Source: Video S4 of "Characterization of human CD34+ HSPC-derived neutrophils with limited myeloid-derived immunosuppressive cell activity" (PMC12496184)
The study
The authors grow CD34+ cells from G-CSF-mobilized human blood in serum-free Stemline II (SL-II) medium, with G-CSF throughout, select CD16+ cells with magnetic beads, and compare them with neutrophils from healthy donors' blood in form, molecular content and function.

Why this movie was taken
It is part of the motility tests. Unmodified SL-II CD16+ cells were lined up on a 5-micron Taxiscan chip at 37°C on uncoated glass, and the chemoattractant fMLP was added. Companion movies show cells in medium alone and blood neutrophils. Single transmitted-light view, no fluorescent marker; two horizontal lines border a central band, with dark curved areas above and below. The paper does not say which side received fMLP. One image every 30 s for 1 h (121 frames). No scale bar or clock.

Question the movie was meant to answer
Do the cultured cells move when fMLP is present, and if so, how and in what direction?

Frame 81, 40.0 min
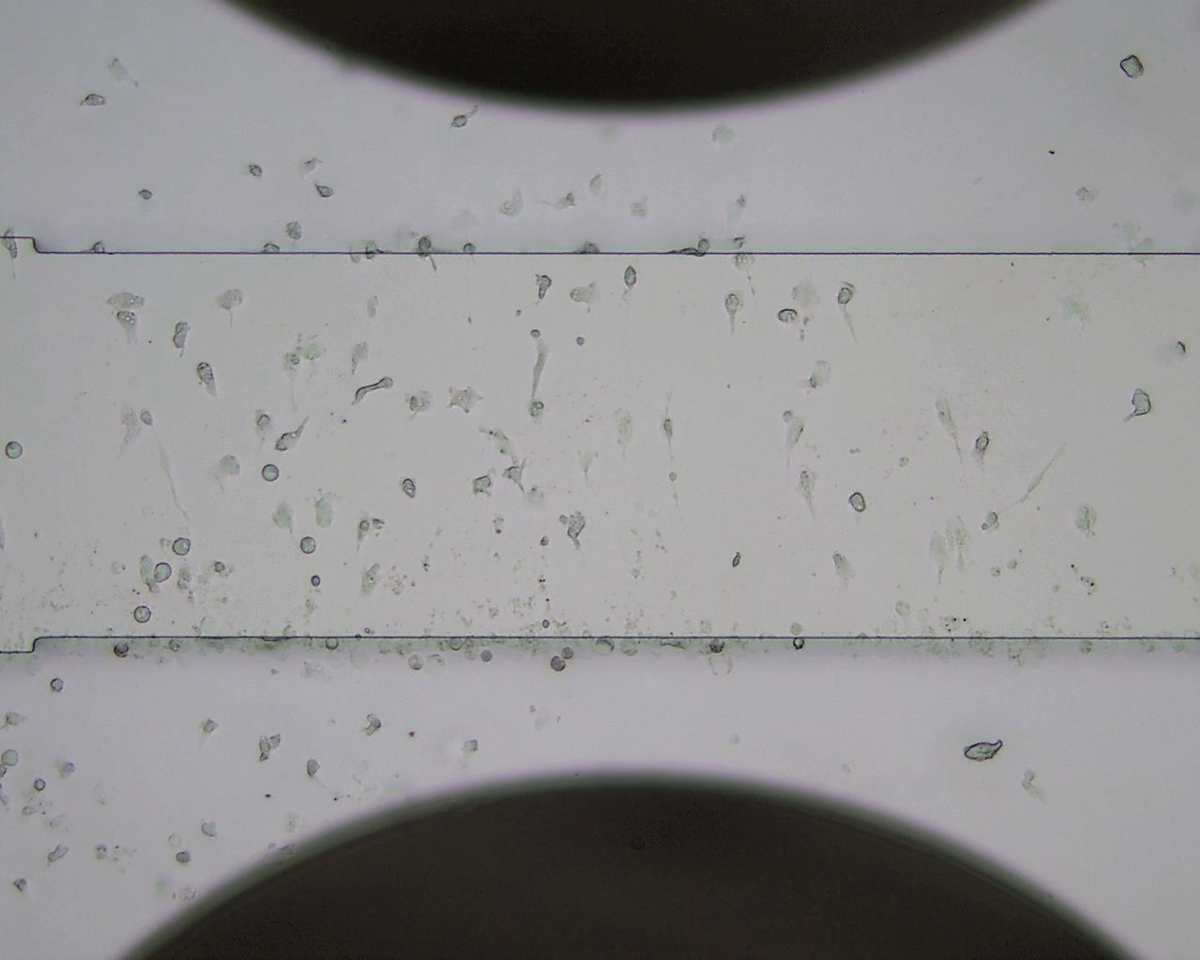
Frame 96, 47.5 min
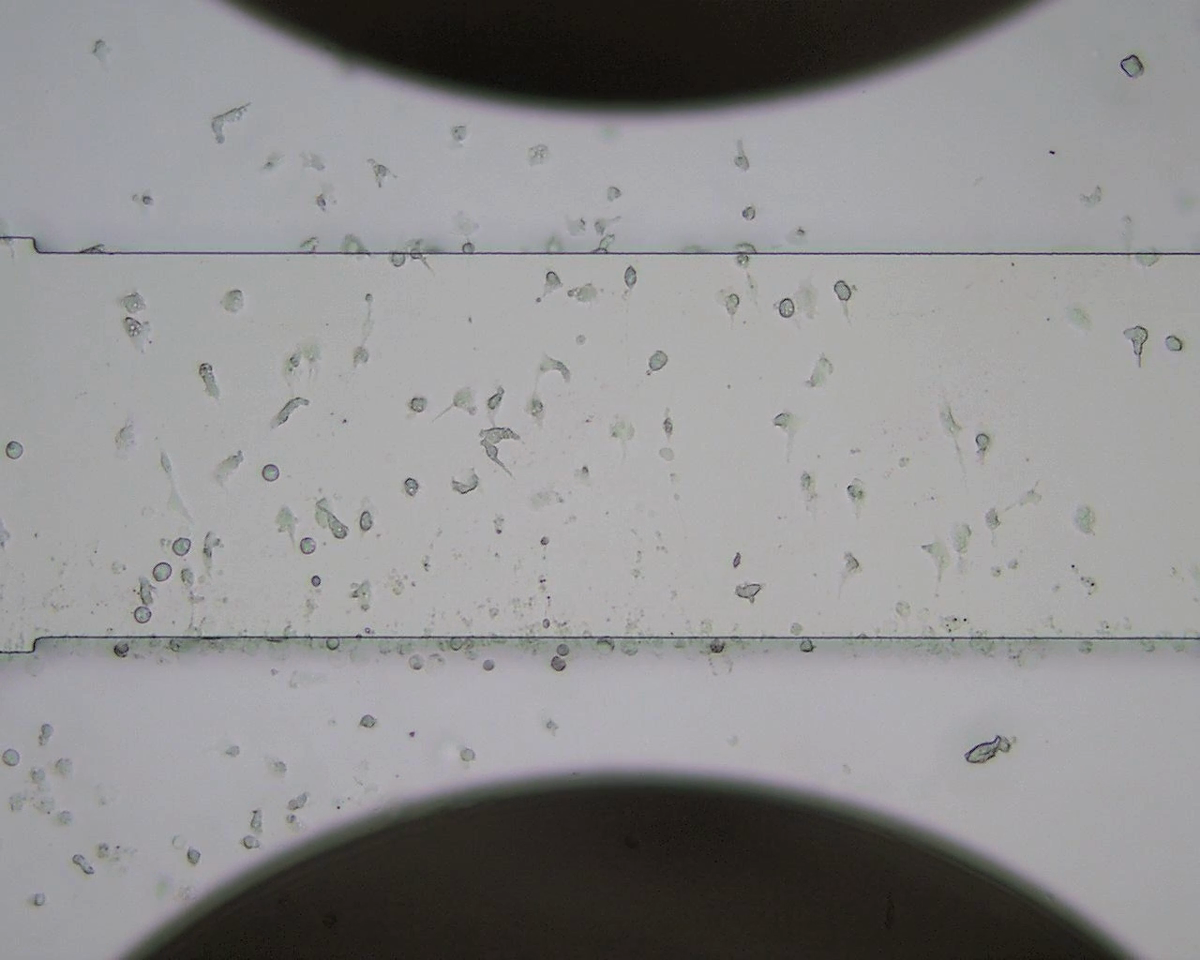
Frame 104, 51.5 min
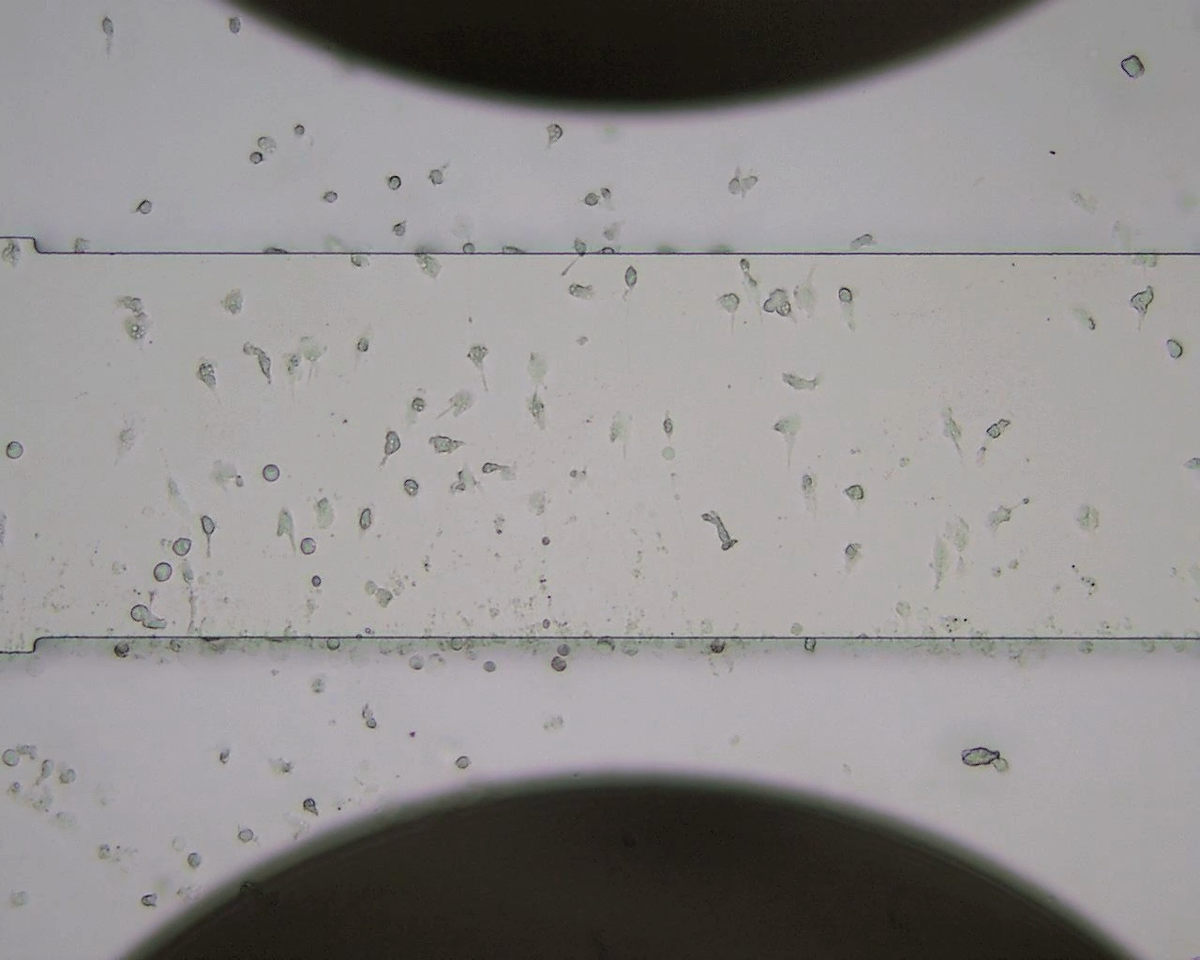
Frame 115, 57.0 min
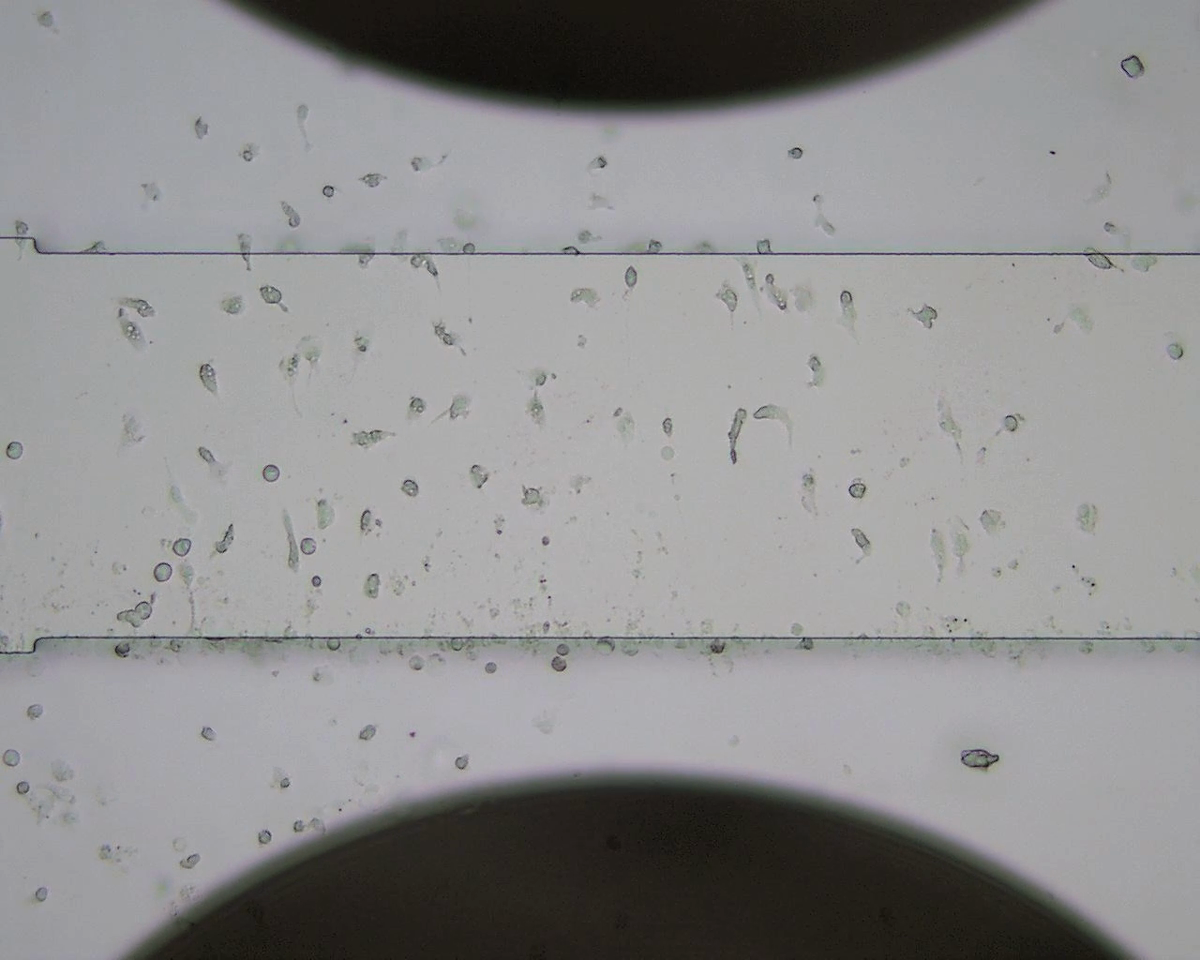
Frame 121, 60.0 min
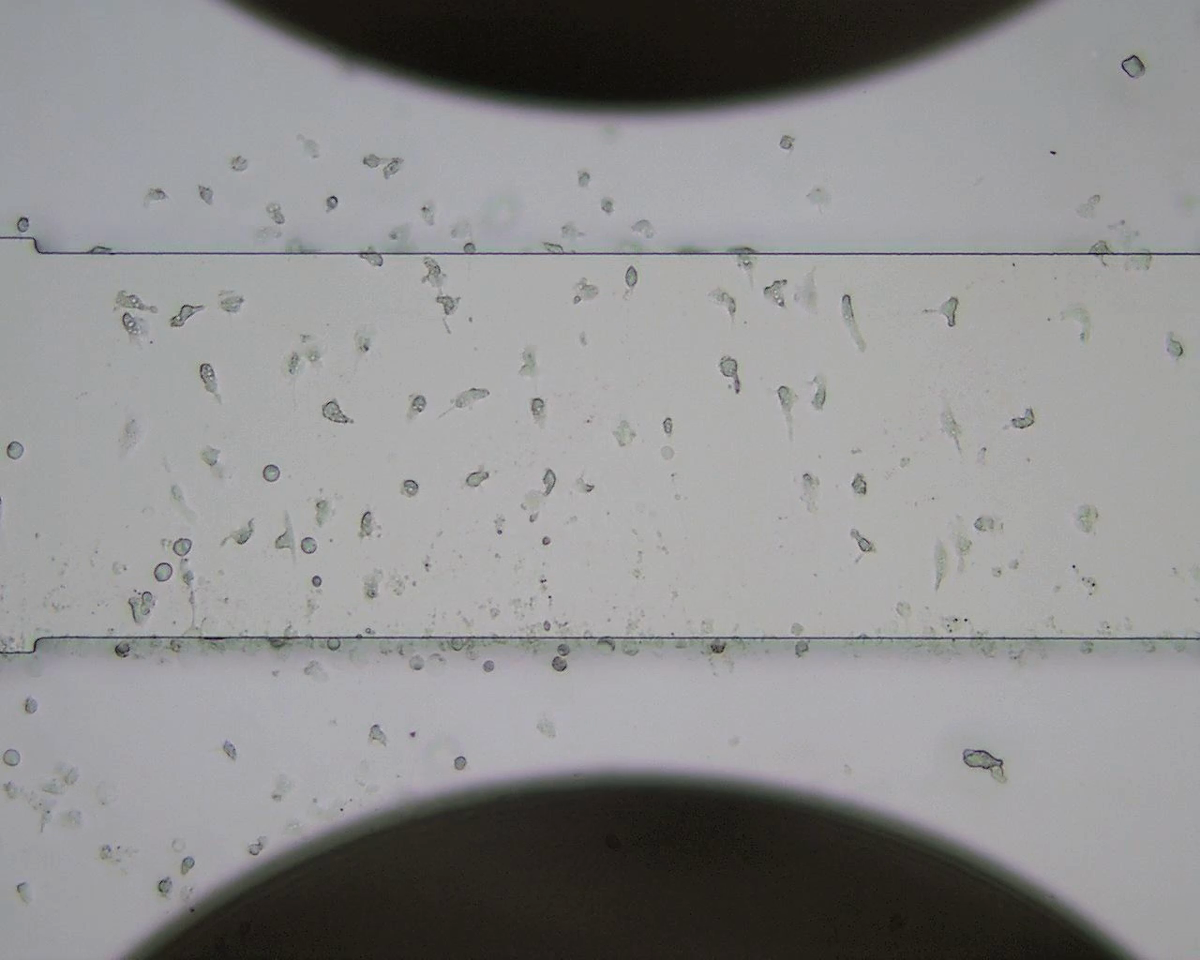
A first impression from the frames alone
One late crawler seems to make a full U-turn: toward the entry edge, sideways past a neighbour, then inward again. Linking the close-ups, one large dark crawler comes back past a stationary round cell between about 42.5 and 46 min. It slides sideways to touch a small compact cell near 48 min, then heads inward again by 51 to 51.5 min. My notes treated the return and the later inward run as separate events. If they are one cell, losing the inward heading can be reversible within one neutrophil. A gradient that has simply vanished then explains less; transient FPR1 desensitization and recovery, contact-triggered repolarization or a random persistent walk fit better. Seen: the positions. Inferred: that it is one cell, and the mechanism. The frame gaps and the contact near 48 min allow an identity swap.

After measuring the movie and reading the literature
One crawling neutrophil makes a genuine U-turn
One lab-grown neutrophil, followed by hand, crawled back toward its starting edge, slid sideways, paused against a neighbour and ran forward again; why it turned, and how often cells do this, could not be tested.

What is untested comes first. The movie has no gradient or receptor readout and no uniform-fMLP comparison, and I did not hand-track the other late cells. The cause and frequency of this behaviour are therefore open.

What is seen is firm for one cell. A dark crawler moves back toward the entry edge (64 px, frames 86-93), swings sideways along flattened cells (93-97), rests against a compact neighbour for about a minute (97-99), then runs inward, 159 px by frame 110. The feared identity swap is excluded for practical purposes: the compact cell stays within a few pixels, two outlines persist in contact, and the crawler leaves from the side it arrived on. Background shift is at most 1 px.

The first bend came before contact with the compact cell, so that contact cannot explain the whole turn. It may explain the last bend, because the cell stalled and rounded there. Tails during both moves suggest that one front was steered, but brief depolarization at frames 98-99 remains possible.

The cells advance together early and less so later: mean cosine to inward 0.85 falling to 0.45, or 0.84 to 0.13 with another tracker. Wandering under weakened guidance is my preferred reading, at about even odds. Three results weigh against it. Late cells are still biased inward. The presumed medium-only blood-neutrophil movie has a similar inward bias (0.47-0.48), so it is not a clean cue-free control. And no second clean U-turn was found among 23 late track pieces, though the tracker also missed the known one. Of 8 automatic candidates in four movies, 6 were viewed and 2 were clean, both in presumed blood-neutrophil movies and none in the matched cultured-cell control. A residual gradient or contact remains plausible; receptor recovery is untested.

The source text, Figure 3 and the supplement passages report directionality and filter assays, not tracks or reversals. U-turns by steering a front are already described (PMC8595366; PMC10553818). What is left is a single late example in a cultured human cell.

An earlier event is a lead only: two thread-linked bodies became one, front toward the entry side, by frames 72-74. One split cell or two tethered cells cannot be told apart. Membrane or nuclear labels, a dye-reported gradient and manual tracks of all late cells would decide.

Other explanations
1. Contact-triggered turn (about 22%). For: flattened cells are touched at frames 92-95 during the first bend; the cell stalls and rounds at the compact cell at 97-99, then leaves at 26 degrees. Against: 67 degrees of the turn (175 to 108) came before contact with the compact cell; contact with another crawler at frames 75-77 did not end the entryward heading. One cell, no contact-free comparison.
2. Residual or recovering gradient re-steers the cell inward (about 22%). For: 226 px inward and late inward bias in checks. Against: alignment is weaker than early; no gradient readout.
3. FPR1 desensitization and recovery (about 5%). For: possible in principle. Against: nothing here measures it; not excluded.
4. Identity swap, drift or frame artefact (about 1%). Against: fixed neighbour, separate outlines, shift up to 1 px.
Percentages are judgement.

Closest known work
Nearest, opened: PMC8595366, which says polarized neutrophils often steer the original front through a U-turn instead of repolarizing. Same: U-turn of a polarized cell. Differs: its experiments impose a receptor cue on HL60 cells in 1D channels.
PMC10553818 (opened): HL-60 cells make continuous U-turns after light stimulation at the back; it cites Gerisch and Keller 1981 (title seen only). Differs: imposed cue.
PMC5507070 (opened): human neutrophil recruitment to fMLP stops as the gradient stabilizes; argues against scavenging and a stop signal. Differs: populations, no U-turn in the parts read.
PMC9154114 (opened): longer directional memory along a CXCL1 gradient. Differs: mouse cells, statistics.
PMC8653704 (opened): review of forward and reverse migration.
PMC9630475 (opened): TAXIScan, uropod retraction defect in infected human neutrophils.
Left as new: only one late example in a CD34+-derived cell, with no known imposed turning cue.

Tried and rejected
Identity swap and drift: rejected. Compact-cell contact as sole cause of the whole turn: weakened by timing, not excluded for the last bend. Reversal counts as rates: rejected, since both trackers failed on the known cell (the first lost it to a pale neighbour, the second matched it in separate pieces of 13, 5 and 13 of 32 frames). For the record, the second tracker gave in-then-out / out-then-in counts, early then late: main 2/0 of 60 and 0/1 of 23; mmc7 11/2 of 46 and 4/0 of 31; mmc8 2/2 of 8 and 1/0 of 4; mmc9 1/1 of 47 and 1/2 of 15. These include tracking errors and pieces, not cells. The first counting pass gave main 3/0 of 90 and 0/1 of 15, and no out-then-in turn in mmc8. Not counted after viewing: main track 125 (starts on a clump), mmc7 track 17 (stationary cells, then a passer-by), mmc8 track 4 (starts on a round cell), mmc8 track 8 (at the image edge).

